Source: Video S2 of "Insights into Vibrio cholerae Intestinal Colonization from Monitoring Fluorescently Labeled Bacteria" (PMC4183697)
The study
The authors infect infant mice by mouth with fluorescent strains of the cholera bacterium and use confocal and two-photon microscopy to examine where the bacteria sit in the small intestine, and which bacterial and host factors affect this.

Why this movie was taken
It is part of the basic description of wild-type bacteria in intact tissue. A segment of distal small intestine, taken 24 h after inoculation of the mouse, was removed without being cut open and imaged by two-photon microscopy in a heated chamber with saline/lubricant gel, a mounting that improves the view of the space between villi. Green is VcGreen, a V. cholerae C6706 strain that constitutively makes GFP; white/yellow is autofluorescence of the intestinal villi. Single panel. The printed clock runs from 0 to about 2 min 26 s; the caption gives about 1.5 s between images, though the number of distinct frames suggests nearer 2 s. Scale bar 10 µm.

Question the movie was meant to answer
How are the bacteria arranged around the villi and in the spaces between them in unopened distal intestine, and what, if anything, do they do over time?

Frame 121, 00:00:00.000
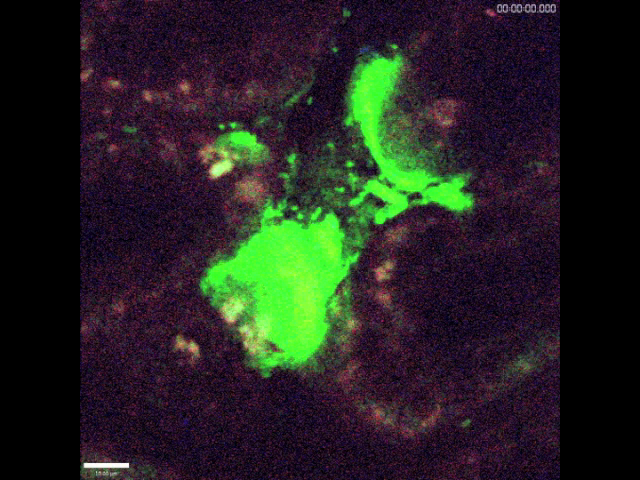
The system is a freshly removed, unopened piece of infant mouse ileum a day into cholera infection, with *Vibrio cholerae* lying on and between the villi, the finger-like folds of absorptive epithelium. The bacterium is a curved rod driven by one polar flagellum. Other work shows that it uses toxin-coregulated pili to hold cells together in microcolonies and secretes cholera toxin, which makes the epithelium release chloride and water. Because GFP is constitutive in this strain, the signal marks where bacteria are, not whether they express virulence genes. Leaving the gut unopened should preserve the spaces between villi, so the movie can test whether bacteria there are fixed or moving.

At this moment the population is strongly clustered. One dense aggregate, about 35 µm across, lies against tissue marked by autofluorescent granules, perhaps the large lysosomal vacuoles typical of suckling ileal enterocytes [PMC12746077]. A second group forms a curved band that seems to follow a rounded villus surface, with short branches at its lower end, and a third, only about 12 µm long, caps the villus beside the gap. Signal in the larger two is too saturated to resolve or count cells. Between them, in a darker gap that is probably intervillous lumen, lie scattered spots and short rods of bacterial size, plus a faint haze that could be out-of-focus or fast-moving cells. A single frame cannot show which bacteria swim, or whether each aggregate grew from one founder.

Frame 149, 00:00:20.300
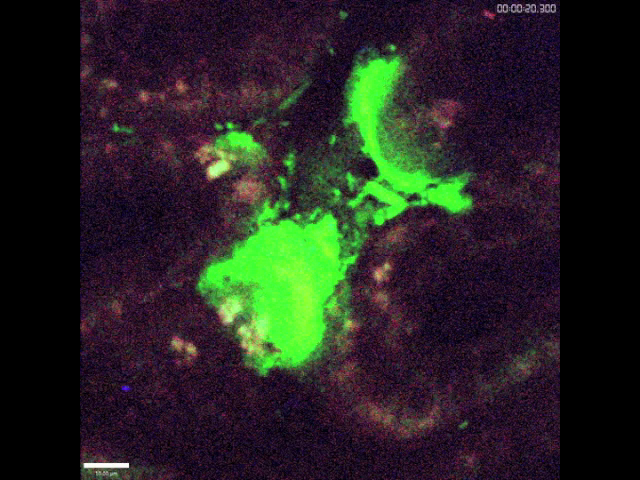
The bacteria are behaving as two populations: those in aggregates hold their places, while some single cells move. Over 20 s the large aggregate and the curved band keep their outlines, shifting about 0.5 µm with the autofluorescent tissue, so their cells are probably held to each other, to mucus or to the epithelium. Growth would be invisible here, since division takes many minutes. In the gap, small spots appear, vanish or change position between images, whereas a column of cells along the villus side keeps a fixed upper and lower cell.

The clearest mover is a lone bacterium in open lumen beside a thin streak of cells on the neighbouring villus. It turns and wanders about 7 µm by 0:20, at no more than about 1.5 µm/s between images. Beside the far villus, a second cell starts about 6 µm from an isolated bacterium and lies only 2 to 3 µm from it by 0:20. That is far too fast for division, so it arrived by moving.

*V. cholerae* swimming in liquid covers tens of micrometres per second. The lumen cell spreads at about 0.2 µm²/s, below the roughly 0.3 µm²/s taken elsewhere as evidence of flagellar movement in mucus [PMC8088521], so diffusion or slow flow would suffice. Faster cells would not be trackable at this image rate.

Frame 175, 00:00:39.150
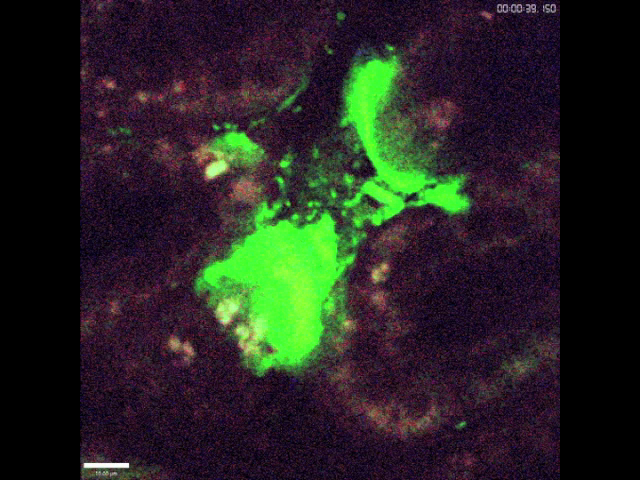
The loose bacteria keep exchanging places within one pocket between the villi while the large colonies stay put. More separate spots and short rods are in focus between the aggregate and the curved band than at 20 s, and their pattern differs from image to image. These movers and the surrounding haze stay mostly beside the colonies, leaving the adjoining lumen nearly empty. Mucus may be confining them, though part of the haze could be a colony just out of focus, and fast swimmers could cross the open lumen between images unseen.

The lone cell in that lumen drifts up to the tip of the thin streak by 0:27 and is then lost from view; it may have settled there or left the focal plane. By 0:36 a cell, perhaps another, lies beside the streak, and it moves about 1 µm by 0:39, so it is not firmly attached.

Not every isolated cell is free. Two cells above the small villus-side cluster hold their places throughout, as do the upper and lower cells of the column, so they are probably attached or trapped. Beside the far villus, the cell that moved in earlier remains close to its neighbour, both brightening and dimming as loosely held cells would when they tilt or shift in depth.

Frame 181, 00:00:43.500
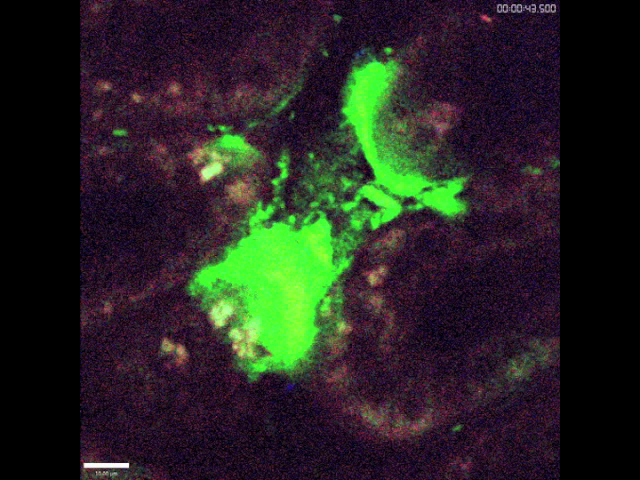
The gut wall now shifts and slightly deforms, carrying its attached bacteria along. Between 0:39 and 0:43 the large aggregate and the granules beside it move about 1.3 µm, mostly sideways, but the curved band moves only about 0.8 µm, so the pocket between the two colonies is stretched by roughly 0.7 µm. A small contraction or relaxation of the gut wall fits this uneven shift better than rigid drift of the mounted segment. Each colony keeps its own shape, which strengthens the view that both are anchored to the villi or their mucus.

The column along the villus side becomes a nearly continuous chain, mostly by 0:42. Its upper and lower cells stay where they were, and new signal fills the space between them. Those cells probably came into focus as the tissue moved, since division cannot fill gaps in 3 s, although loose cells could have joined. In the pocket, loose cells still change pattern, with no loss of distinct spots.

The cell beside the thin streak is not attached: it moves about 2.4 µm away from the streak by 0:42 and partly back by 0:43. Two spots beyond the curved band also flickered on at 0:35, when the tissue briefly shifted the same way, so refocusing explains their appearance better than arrival.

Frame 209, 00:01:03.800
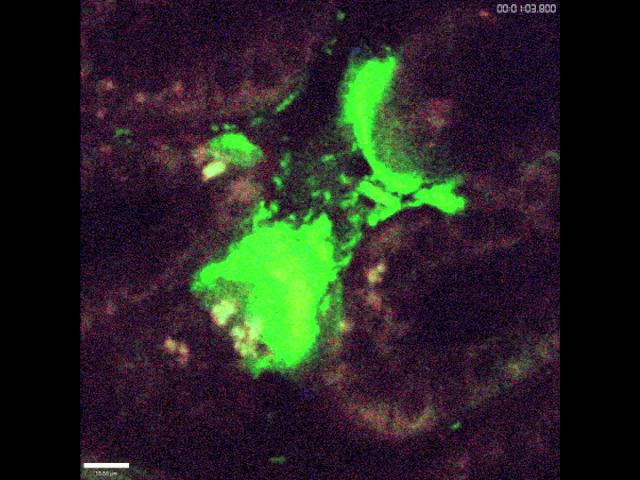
The gut wall partly relaxes and the villus-side column sheds its extra cells, while the colonies stay anchored. The stretch between the aggregate and the band falls by more than half by about 0:51. Over the same seconds the chain draws into a short column, branches toward the lumen at 0:51 and breaks into separate cells by about 0:54. Its upper and lower cells remain in their original places, so the column has a fixed core that other bacteria join, leave or pass in depth. The small cluster beside it and the two cells above that cluster stay sharp, so a general focus change is not enough and some loosely held cells probably moved off. The pocket's other cells keep rearranging without becoming fewer.

Below the large aggregate, a rod comes into view at about 0:54. If it is one cell, it moves about 4.5 µm in 10 s and turns, far slower than free swimming and within the range of Brownian motion.

The isolated bacterium by the far villus still brightens, dims and changes shape in place, as a tethered, wobbling cell would. The two spots beyond the curved band fade as the tissue relaxes, as fixed cells carried out of focus would, so their loss says nothing about detachment.

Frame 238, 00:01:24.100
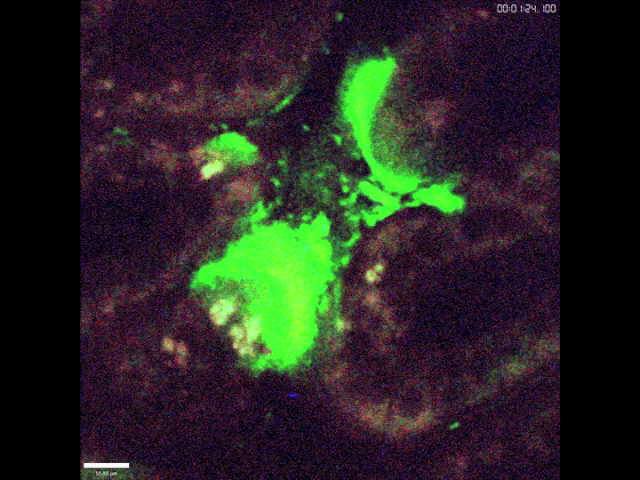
The system still holds anchored colonies and loose bacteria side by side, and the loose cells that can be followed move at about the pace of diffusion. The rod below the large aggregate repeatedly reorients, wanders about 7 µm from 1:04 to 1:18 and has left its earlier position by 1:24. In the pocket, one cell near the curved band moves about 2 µm one way by 1:11, then about 5 µm back toward the band by 1:21. The rod below the aggregate spreads at roughly 0.3 µm²/s, about the level above which others infer flagellar movement in mucus [PMC8088521], so Brownian motion alone could explain it. The method favours slow cells, because fast ones leave between images.

The two core cells of the villus-side column stay near the villus throughout, probably tethered or trapped, while cells nearer the middle of the pocket keep changing pattern.

A single bacterium along the lower villus keeps its place and orientation, shifting only slightly with the tissue, as an attached cell would. The gut wall itself is almost still. The large colonies show no net growth or spread; 20 s is too short to test division.

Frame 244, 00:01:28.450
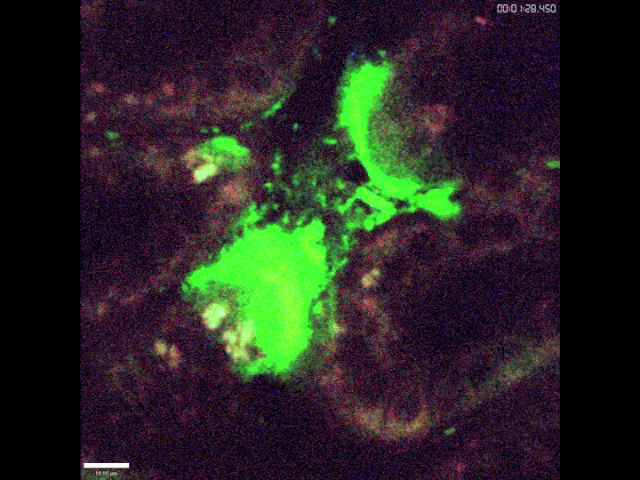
The gut wall is moving and slightly deforming again, carrying the colonies with it. Between 1:24 and 1:28 the autofluorescent granules beside the large aggregate shift about 1.9 µm, while those in the villus across the gap and the curved band shift about 1.4 µm, so the aggregate and band draw roughly 0.7 µm apart sideways. This repeats the uneven movement seen at 0:43, and favours muscle contraction or relaxation, or gentle deformation of the mounted tissue, over rigid drift. The aggregate and curved band keep their overall form, as bacteria held to tissue or mucus would.

The two core cells of the villus-side column keep their relative positions; the upper one brightens and resolves into a close pair, probably through tilting or refocusing. The rod beside the curved band, which wandered there through the pocket, stays within about 0.5 µm while changing its angle, so it may be pausing or briefly caught.

Cells along the aggregate's upper margin rearrange within seconds, as does the loose group between it and the band, so the attached masses retain a mobile fringe. A rod brightens by the far-side villus, at the margin of the field, as it did when the wall shifted at 0:43 to 0:49. It was therefore probably brought into view by the tissue rather than newly arrived.

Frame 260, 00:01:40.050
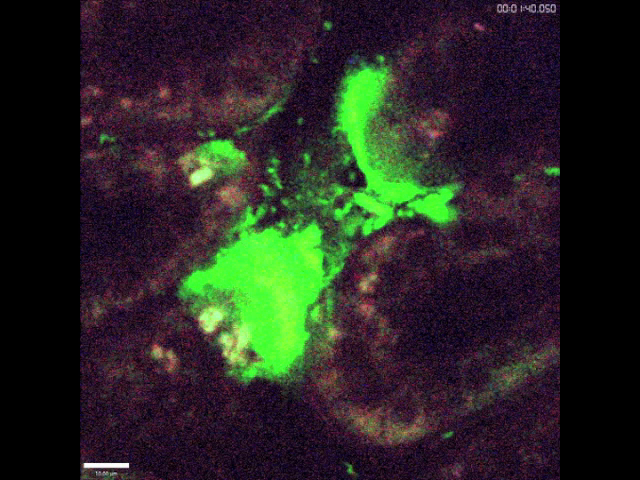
The gut wall holds its displaced position and rocks back and forth, while a bacterium beside the curved band leaves it. The aggregate moves a further 1.2 µm by 1:40, reversing at about 1:33 and advancing again, which fits gut-wall movement better than steady drift. The pocket is then stretched by about 1.1 µm relative to 1:24.

The departing rod, if it is one cell, moves about 2 µm by 1:31, then wanders farther into the pocket, reaching about 5.5 µm from its start, relative to the tissue, by 1:40. Its pause beside the band was therefore not lasting attachment. Diffusion or slow flow could carry a cell this far, and similar neighbours could be mistaken for it, so swimming is still unproven.

Other single cells look more firmly held. The far-side rod stays in view through 1:40, as expected while the tissue remains displaced, and so does the rod along the lower villus. The two core cells of the villus-side column also persist, while extra cells appear around the upper one and may have joined it or tilted into focus.

A rod in the lumen below the aggregate, about 20 µm beyond the colony edge, appears only at 1:40, too briefly to interpret.

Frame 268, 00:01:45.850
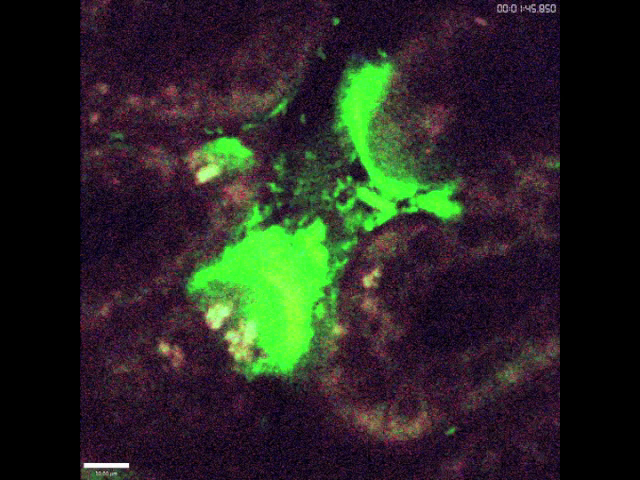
The gut wall is now recoiling toward its earlier position, unevenly, with its colonies aboard. From 1:40 to 1:46 the large aggregate and its neighbouring granules move back sideways by about 1.3 µm, the villus across the gap by 0.7 µm and the curved band by only 0.5 µm, so about half of the stretch between aggregate and band is released. An elastic return of this kind suits a passing contraction, or release of a strain in the mounted segment, rather than drift.

Several tethered-looking bacteria dim almost in place: the isolated cell by the far villus, the far-side rod and the upper core cell of the villus-side column. The tissue probably also moved slightly in depth, though tilting could contribute. The lower core cell stays as bright as before. The extra cells around the upper one blur along with it, which weakens the idea that they had joined it. Fewer sharp cells in the pocket therefore need not mean dispersal.

Where bacteria stay in focus, the mobile fringe keeps rearranging. Cells beside the band outline a small dark space, and a strand along the aggregate's margin resolves into short rods. The rod in the lumen below the aggregate is gone by 1:43, so it was not stably held in view, although refocusing could also hide it. The lower-villus rod stays attached.

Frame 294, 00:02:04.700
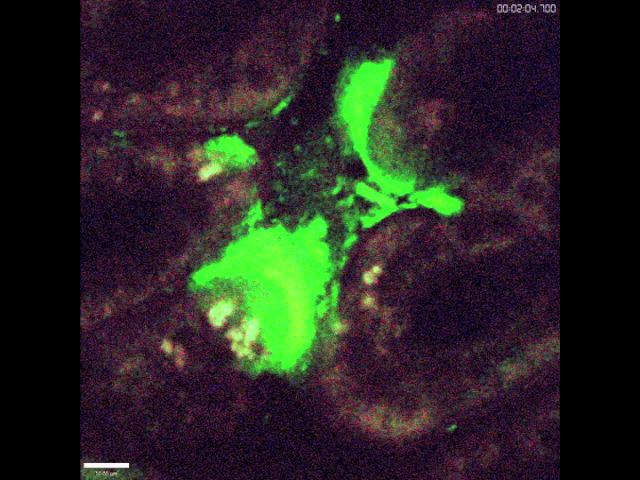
The gut wall completes its recoil and has probably also shifted slightly in depth, bringing a neighbouring level of the same colonies into view. By about 1:53 the aggregate and the band are back to nearly their starting separation, though the whole field remains about 3 µm from where it began. So the deformation was reversible, riding on a slow drift. Haze behind the curved band shrinks, its lower branches gain cleaner edges, and granules in the villus across the gap sharpen a little. The large aggregate and band move only with the tissue, so the population remains anchored.

Loose cells lose definition unevenly. The villus-side column looks longer at 1:47, and its lower core cell stays bright until 1:53. By 1:54 both core cells are faint, and the column has largely merged into haze by 2:04. The cells that outlined a dark space beside the band rearrange and thin out by 1:54. Dispersal may contribute, but refocusing cannot be excluded. The cell that left the band is still wandering in the pocket, passing near its old place at 1:54.

Along the aggregate's margin, bacteria form a longer, more continuous strand against the facing villus from 1:54 onward, probably surface-associated cells newly in focus. The lower-villus rod persists. A faint fixed spot in the lumen below the aggregate has relatively strong autofluorescence, so it is probably a granule or debris, not the bacterium seen briefly farther away at 1:40.

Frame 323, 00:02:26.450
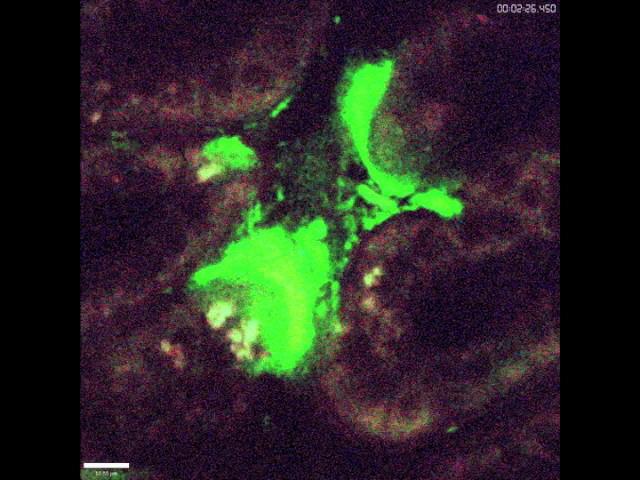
The colonies end the movie where they began relative to the tissue, anchored to villi or their mucus, while bacteria between them continue to exchange places. Over these 22 s the large aggregate and curved band keep their outlines, moving about 0.5 µm with the tissue, and the gut wall makes no further large movement.

In the pocket, spots change from image to image. A loose column reappears beside the villus at 2:22, but only one rod is clear there by 2:26. A cell occupies nearly that spot from 2:19, changing shape, so it may be tethered and tilting. Along the facing villus, the upper strand looks beaded by 2:22, showing separate cells; they may be loosening or merely refocusing.

The lower-villus rod persists, as do the two cells above the small villus-side cluster, so single cells as well as colonies can be held. The fixed spot below the aggregate also stays, but its autofluorescence makes it a poor candidate for a bacterium.

The movie supports clustered, attached bacteria with a mobile fringe. The few loose cells that could be followed move no faster than diffusion, but images 1.5 to 3 s apart cannot exclude faster swimmers, and two minutes is too short to measure growth.

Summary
*Vibrio cholerae* in this infant mouse ileum lies mainly in dense clusters held against the villi, with looser cells around them. Other work shows that toxin-coregulated pili bind cells into microcolonies; this movie does not test that. From 0:00 to 2:26 an aggregate about 35 µm across, a curved band following a villus and a smaller villus-side cluster keep their places, moving only with the tissue. The gut segment drifts about 3 µm overall and deforms twice: briefly at 0:43, and more strongly from 1:24, peaking near 1:40 and recoiling by about 1:53. Both times the aggregate moves farther than the band, stretching the pocket by about 1 µm, and the colonies ride along. Muscle activity or strain in the mount could cause this. Focus changes with these movements, and a lasting change follows at about 1:50.

In the pocket between the colonies, loose cells change pattern in almost every image. A column beside the villus keeps two fixed core cells until about 1:53, while other cells fill in around them by 0:43 and leave by 0:54. Some single rods stay put: one along the lower villus persists from start to end. No growth is evident, nor expected in two minutes.

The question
The movie answers partly. The arrangement is clear: bacteria form dense colonies against villus surfaces and in the space between villi, with scattered cells in the adjoining pocket and a few single cells along villi (0:00, 0:43, 2:26). Comparing 0:00 with 2:26 shows that the colonies are stable and move with the tissue, so they are probably anchored to epithelium or mucus. Comparing 0:43, 1:24 and 1:45 shows that pocket cells rearrange. Three loose cells could be followed: one in open lumen (0:00 to 0:27), one below the aggregate (0:54 to 1:21) and one in the pocket (1:01 to 2:00). They turn and wander at about 0.2 to 0.3 µm²/s, no faster than the level above which others infer flagellar movement in mucus (about 0.3 µm²/s) [PMC8088521]. Diffusion is enough to explain them, but images 1.5 to 3 s apart in one plane would miss fast swimmers. Colony growth, clonality and the means of attachment are not answered.

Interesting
1. Loose bacteria stay concentrated in the pocket between colonies, while nearby lumen is almost empty. One apparent cell followed for a minute stays within about 6 µm. Mucus may retain cells shed by the colonies, although slow diffusion would also keep a cell close for that long. Confidence is moderate for the pattern and low for the cause, since fast swimmers could be missed. Label mucus, add tracer beads, image volumes faster and compare non-motile mutants.

2. Single rods hold their places on villi, most clearly the lower-villus rod. They could be colony founders or cells that left colonies. I am fairly sure it is held, but unsure of its origin or fate. Follow such cells for hours, mix differently labelled strains and compare pilus mutants.

3. Bright autofluorescent granules lie beside the large aggregate and the small cluster. They could be the lysosomal vacuoles of suckling ileal enterocytes [PMC12746077], perhaps changed by infection, or mark a villus region bacteria favour. Confidence is low, because similar granules lie in a villus across the gap and elsewhere. Tissue autofluorescence also rises during this movie, and more than threefold in the companion movie, perhaps through light exposure, so brightness alone is a poor sign of infection. Stain lysosomes, control exposure and compare colonized, uncolonized and uninfected villi.

